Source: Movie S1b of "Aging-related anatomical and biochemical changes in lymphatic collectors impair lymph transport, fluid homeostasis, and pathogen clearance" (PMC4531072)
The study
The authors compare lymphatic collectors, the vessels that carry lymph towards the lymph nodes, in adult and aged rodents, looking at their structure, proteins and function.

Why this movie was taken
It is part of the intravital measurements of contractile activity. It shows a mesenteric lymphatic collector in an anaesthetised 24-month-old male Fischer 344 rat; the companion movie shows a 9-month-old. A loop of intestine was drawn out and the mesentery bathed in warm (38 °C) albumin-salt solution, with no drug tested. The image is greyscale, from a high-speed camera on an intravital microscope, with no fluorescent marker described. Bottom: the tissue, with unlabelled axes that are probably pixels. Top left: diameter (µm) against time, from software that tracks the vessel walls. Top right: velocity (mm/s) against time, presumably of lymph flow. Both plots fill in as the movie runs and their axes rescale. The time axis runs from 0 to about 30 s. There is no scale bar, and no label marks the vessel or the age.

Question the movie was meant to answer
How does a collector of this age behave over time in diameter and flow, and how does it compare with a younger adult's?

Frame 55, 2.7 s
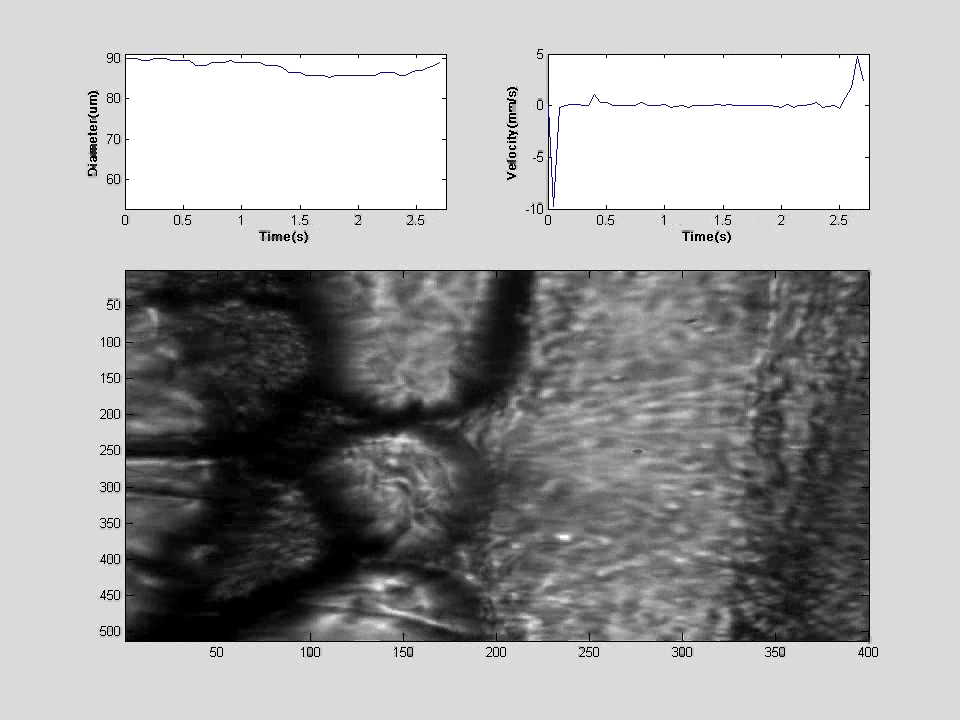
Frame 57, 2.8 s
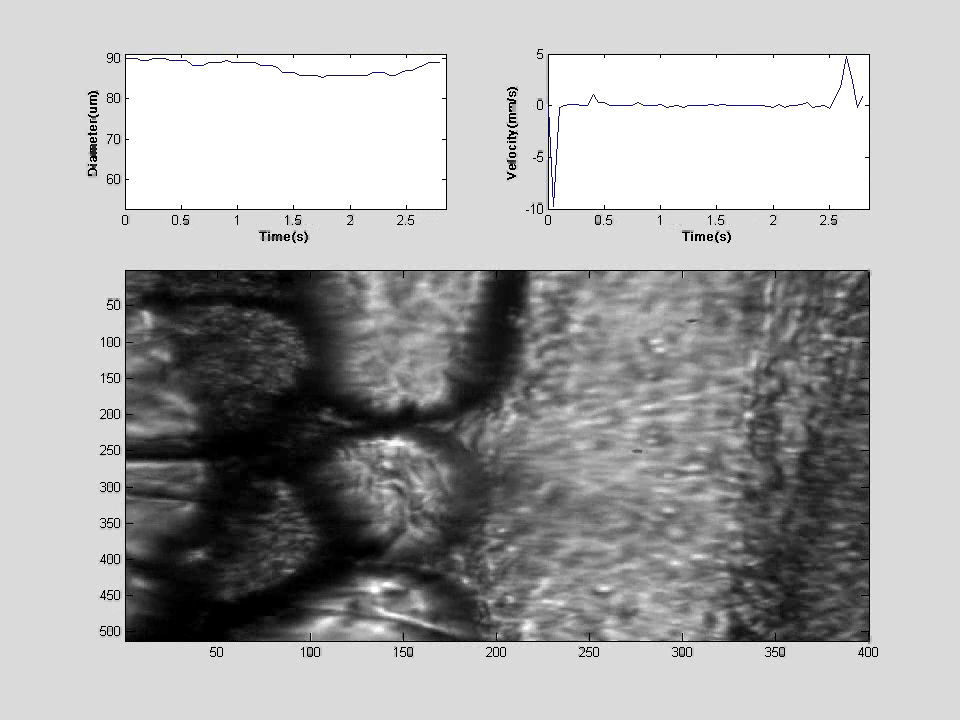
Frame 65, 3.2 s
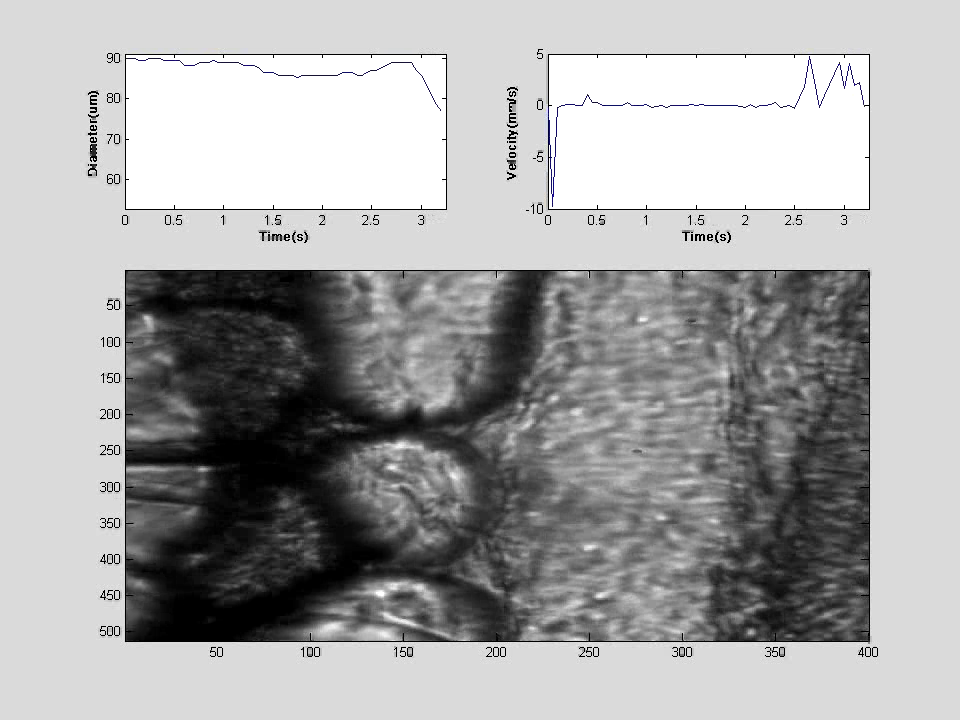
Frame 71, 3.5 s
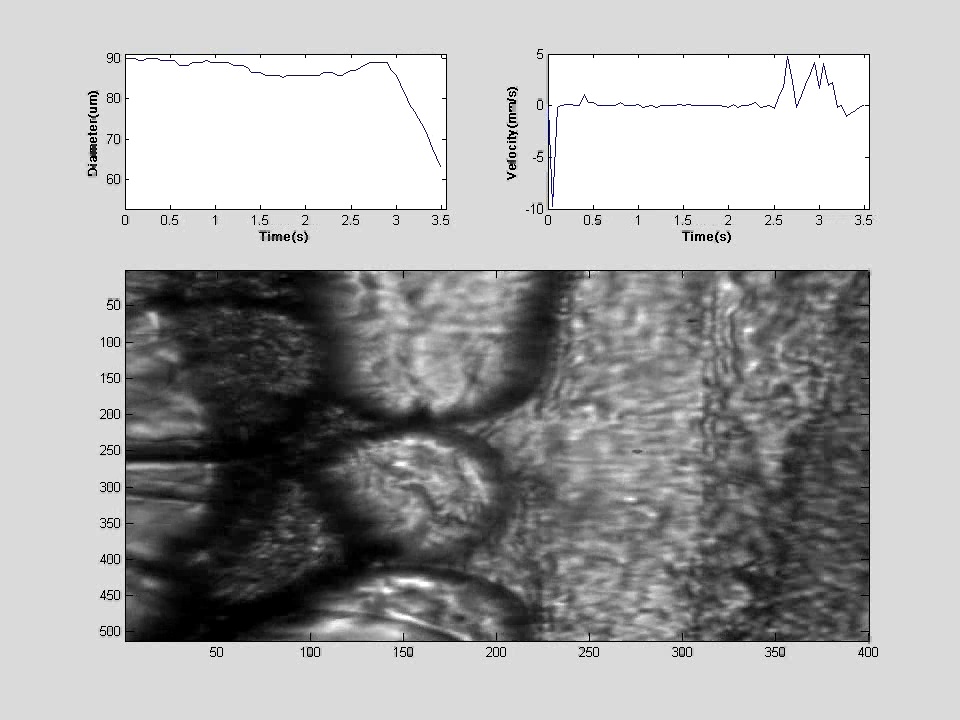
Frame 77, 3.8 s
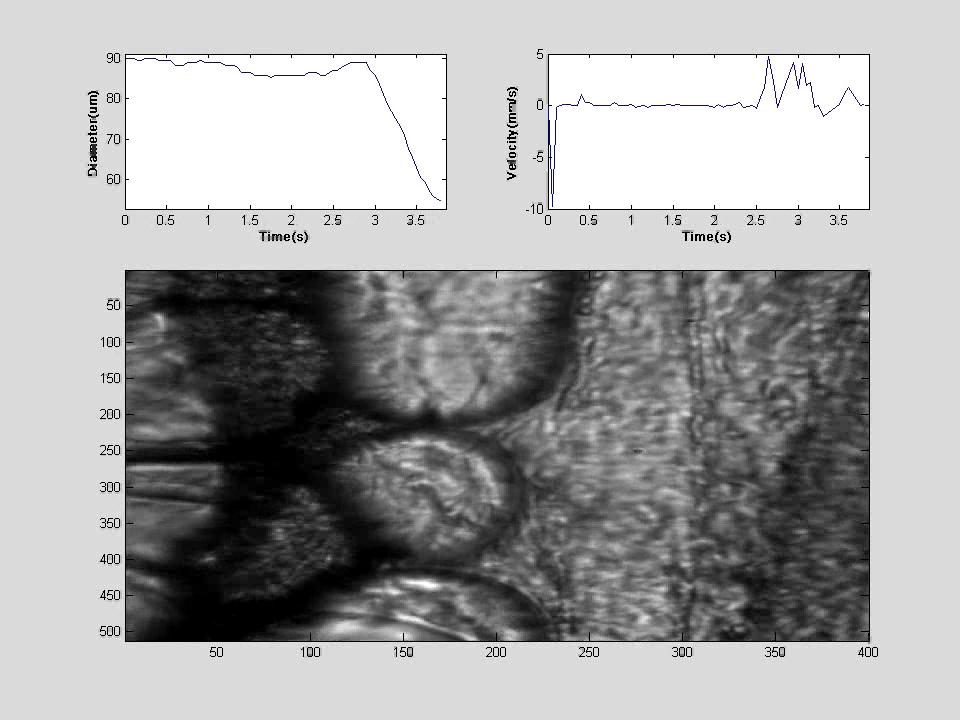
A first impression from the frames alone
Each squeeze is preceded by a lymph surge and then widening, but a similar stretch at 9 s triggers no beat. Frames: lymph starts moving from the upper toward the lower adipocyte about 0.8 s before each squeeze, and the segment widens 0.6 to 0.7 s before it, peaking near 89 to 90 µm both times. The 9 s pulse separated the walls by about 3 µm but reached only about 84 µm, and no beat followed. Established: stretch advances pacemaking, and contraction waves are conducted between lymphangions. Inference: the segment may need an absolute diameter threshold, may still have been recovering at 9 s, or may be driven by a conducted signal that arrives with the inflow. With two beats these cannot be separated, but the repeated order is not explained by a purely local random pacemaker.

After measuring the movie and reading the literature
Lymph arrives and widens vessel before squeezes
In one old rat's lymph vessel, both recorded squeezes came after lymph rushed in and widened the segment for about half a second, while three weaker inflows that came as it was still refilling were followed by no squeeze.

A lymph collector is a chain of small pumping chambers. The segment in view squeezed twice in 30 s, and the first reader noticed that each squeeze followed a rush of lymph and a widening. That is true in 2 of 2 beats. Kymographs show cells standing still, then accelerating from the upper to the lower edge from about 2.0 and 25.6 s. The walls then separate from about 2.3 and 25.8 s, by 9-23 display pixels against noise below 1, and narrowing passes resting width near 3.0 and 26.5 s. The authors' trace shows the same rise.

The 9 s pulse is real but is better called refilling than stretch. After the first squeeze forward flow decays through 6-8.5 s, then comes in three pulses, near 9, 15 and 16 s, and nearly stops from 18 to 25.5 s. The 9 s pulse raises width by about 5-12 pixels and leaves it below its later resting value; the 15 s pulse brings it close to resting. None of these three was followed by a beat. The plotted diameter and velocity barely register the 9 s flow.

What would decide the cause is missing. The upstream chamber is outside the picture. I tested whether narrowing spreads in order along the vessel; it does not detectably do so at 20 frames/s, so a conducted wave is neither shown nor excluded. Upstream ejection remains the likeliest source of the inflow, about 0.7, mainly on prior knowledge: in isolated rat lymphatics most forward flow can occur during distension, and pressure, stretch and conducted waves set where beats start. A model already combines stretch, threshold and refractory period. Size of stretch, its speed and recovery time all differ together between the two pulses with a beat and the three without, and the three arrived while the vessel was still refilling.

The 9-month vessel shows no widening of 1 pixel or more before 3 of 3 beats. With one vessel per age this says nothing about ageing.

The paper plots the rise and the burst in Fig 2b, but the passages I read do not discuss them; the supplement pages I viewed do not show this experiment. Fig 2b shows about 1 mm/s where the movie shows almost 5.

Verdict: a true observation, a known kind of event, an untested trigger. The small additions are three beatless refilling pulses and the plot's failure to register the one at 9 s.

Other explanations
1. Diameter or stretch threshold near 88-89 µm: allowed (0 of 3 weaker pulses ended above resting width). Against: the recording opens near 90 µm and drifts to about 86 over 2 s without a squeeze, though what came before is unseen. About 0.2 as a contributor.
2. Speed or size of inflow: pre-beat flow is faster (26-29 px/frame or more against 2-16), but the beat 2 figure and part of the 9 s figures have low correlation. About 0.25.
3. Recovery (refractory) state: failures came about 5, 11 and 12 s after maximum narrowing, the success about 22 s. Cannot be separated from 1 and 2. About 0.25.
4. Conducted wave as trigger, widening a bystander: simplest by prior knowledge, but no ordered spread seen. About 0.4.
5. Chance order with a local random pacemaker: only two beats; cells were nearly still for about 7 s before the second inflow. About 0.1.
6. Artefact: drift is rejected because walls move oppositely; vibration near 6 Hz is smoothed or stabilised; a quiet window stays within 1 px/frame; a single dark frame near 15 s is only a brightness flicker. Below 0.03.
7. Inflow from downstream suction, respiration or gut movement: about 0.2. A slow reversal at 11.3-12 s and return shows external shifts occur.
These contributors are not exclusive.

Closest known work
NEAREST: PMC8357335 (opened): in isolated rat lymphatics most positive flow occurs during distension rather than contraction, frequently though not always, ascribed to neighbouring lymphangions. Same kind of event. What is left: seen in a living 24-month rat, with weaker pulses and no beat in the same interval.
PMC12148206 (opened): rat mesenteric segments; raised inflow pressure promotes antegrade waves, pressure/stretch sets the pacemaker site, imposed flow inhibits. Isolated; no single natural inflows.
PMC5147819 (opened): model with stretch sensitivity, refractoriness and a calcium threshold. Theory.
PMC6456495 (opened): rat thoracic duct beats entrain to oscillating flow; upstream ejection expected to pace neighbours. Imposed flow.
PMC10692214 (opened) and PMC7763507 (opened): propagation along chains; a squeeze fills the next segment.
Zawieja 1993, Dixon 2006 and Davis 2009 (stretch rate) were seen only as citations, not opened, and may already contain this.

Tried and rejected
Patch matching of the lumen locked onto static texture and vibration and gave no usable velocity even where flow is visible; discarded. The authors' plotted velocity was not used for timing beyond confirming bursts. Wall tracking fails during squeezes; in a check bands 10, 44 and 78 give false late peaks at 26.7-26.85 s (band 10 also 3.35 s) and were excluded, for beat 2, from the order test in a check.

Against my reading: no spatial order of narrowing; beat 2 inflow speed poorly correlated; a third beatless pulse at 16.2 s that my first report missed; 90 µm at the start without a squeeze; no pre-beat widening in 3 of 3 adult beats. Not possible: absolute speed (no scale bar, axes may be stretched differently), adult lumen flow.

